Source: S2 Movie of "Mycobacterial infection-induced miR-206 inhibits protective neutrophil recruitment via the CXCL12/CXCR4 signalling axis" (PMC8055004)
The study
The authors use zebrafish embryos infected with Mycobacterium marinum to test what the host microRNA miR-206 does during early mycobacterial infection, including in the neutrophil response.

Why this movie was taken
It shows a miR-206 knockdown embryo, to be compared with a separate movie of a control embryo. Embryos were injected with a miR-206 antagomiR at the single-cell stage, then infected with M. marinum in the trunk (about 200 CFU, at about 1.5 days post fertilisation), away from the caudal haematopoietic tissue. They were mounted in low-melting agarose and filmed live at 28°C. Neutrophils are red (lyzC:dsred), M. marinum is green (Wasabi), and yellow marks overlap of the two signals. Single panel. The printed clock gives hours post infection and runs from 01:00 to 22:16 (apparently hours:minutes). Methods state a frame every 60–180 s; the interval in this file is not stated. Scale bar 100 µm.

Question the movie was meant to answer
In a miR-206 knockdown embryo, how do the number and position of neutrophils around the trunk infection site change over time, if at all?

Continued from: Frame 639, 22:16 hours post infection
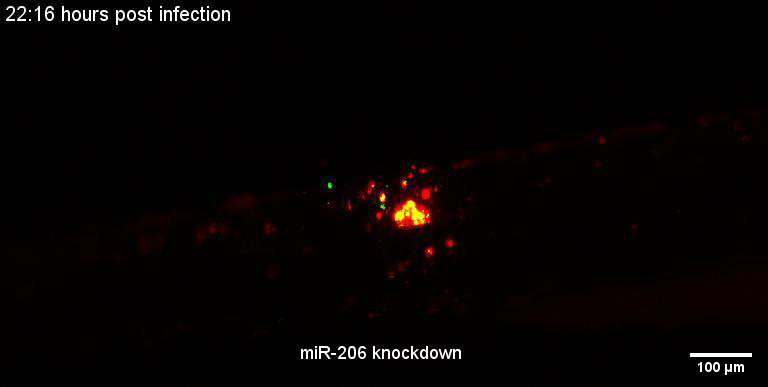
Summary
Neutrophils and other phagocytes gather where tissue is damaged or microbes are present, then stay, search or leave as local signals change. In this miR-206 knockdown embryo, a dense neutrophil swarm already covered most of the bacteria at 01:00, partly perhaps because of the needle wound. Between about 01:56 and 10:00, its outer neutrophils crawled away, paused and often returned at a few µm/min, which fits local searching better than steady departure. The core thinned over the same period, mainly after 05:00, and by 09:00 covered about a quarter less area than at 01:00; it then refilled and was back at its starting level by about 22:00. Wasabi spots with little lyzC:dsred travelled to and from the site from 02:04 on, probably inside unlabelled macrophages, and around 06:44 a neutrophil probably carried bacteria outward too. Two trunk neutrophils crept inward late, one after 13:48 and one after 17:16. Wasabi signal in the core rose by about half between 10:00 and 18:36, as overlap became a rounder, lobed mass; packing contributes, and so may growth or incoming bacteria. At 22:16 the swarm and a remnant of the bacterial clump both persisted.

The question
The movie answers this mostly for position and partly for number. Neutrophils remain massed at the infection site throughout, with no general dispersal. Neutrophil-covered area within 100 µm of the core falls by about a fifth by 12:00 and largely recovers by 22:00. Positions change mainly at the edges: cells leave and return early, and a few converge from over 200 µm late. Cell numbers cannot be given because packed core cells cannot be counted, and movement in depth could change the area. Persistent lyzC:dsred also does not prove that the same neutrophils stay; replacement, or stable dsRed in dying or engulfed cells, could look similar. Initial recruitment before 01:00 was missed. In the companion control movie, neutrophils around the bacteria are sparser and more scattered, covering less than half the area seen here, but one embryo of each, with separate display settings, cannot establish an effect of miR-206 loss.

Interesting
First, Wasabi spots with little lyzC:dsred move outward and back at phagocyte speeds (02:04–02:20, 05:24–09:44, 10:00–13:08). Macrophages may be spreading bacteria and also bringing them back, as macrophages are known to spread M. marinum in zebrafish (PMC4348563). Carriage by a cell is likely, its identity less certain; a macrophage reporter such as mpeg1, with macrophage depletion, would test it.

Second, part of the bacterial clump stays largely uncovered beside the swarm for over 21 hours. It could lie inside macrophages, at another depth or somewhere neutrophils cannot reach. I am confident it persists, but unsure why; confocal stacks with macrophage and membrane labels would distinguish these.

Third, the core thins and refills while its bacterial signal stays steady and then rises. Neutrophils may be turning over around growing bacteria, or macrophages may be engulfing bacteria-laden neutrophils, an early step toward a granuloma. The dip and refilling are measurable, the granuloma idea speculative. Photoconverting core neutrophils, with death and macrophage markers, would show whether they survive, leave or are eaten.

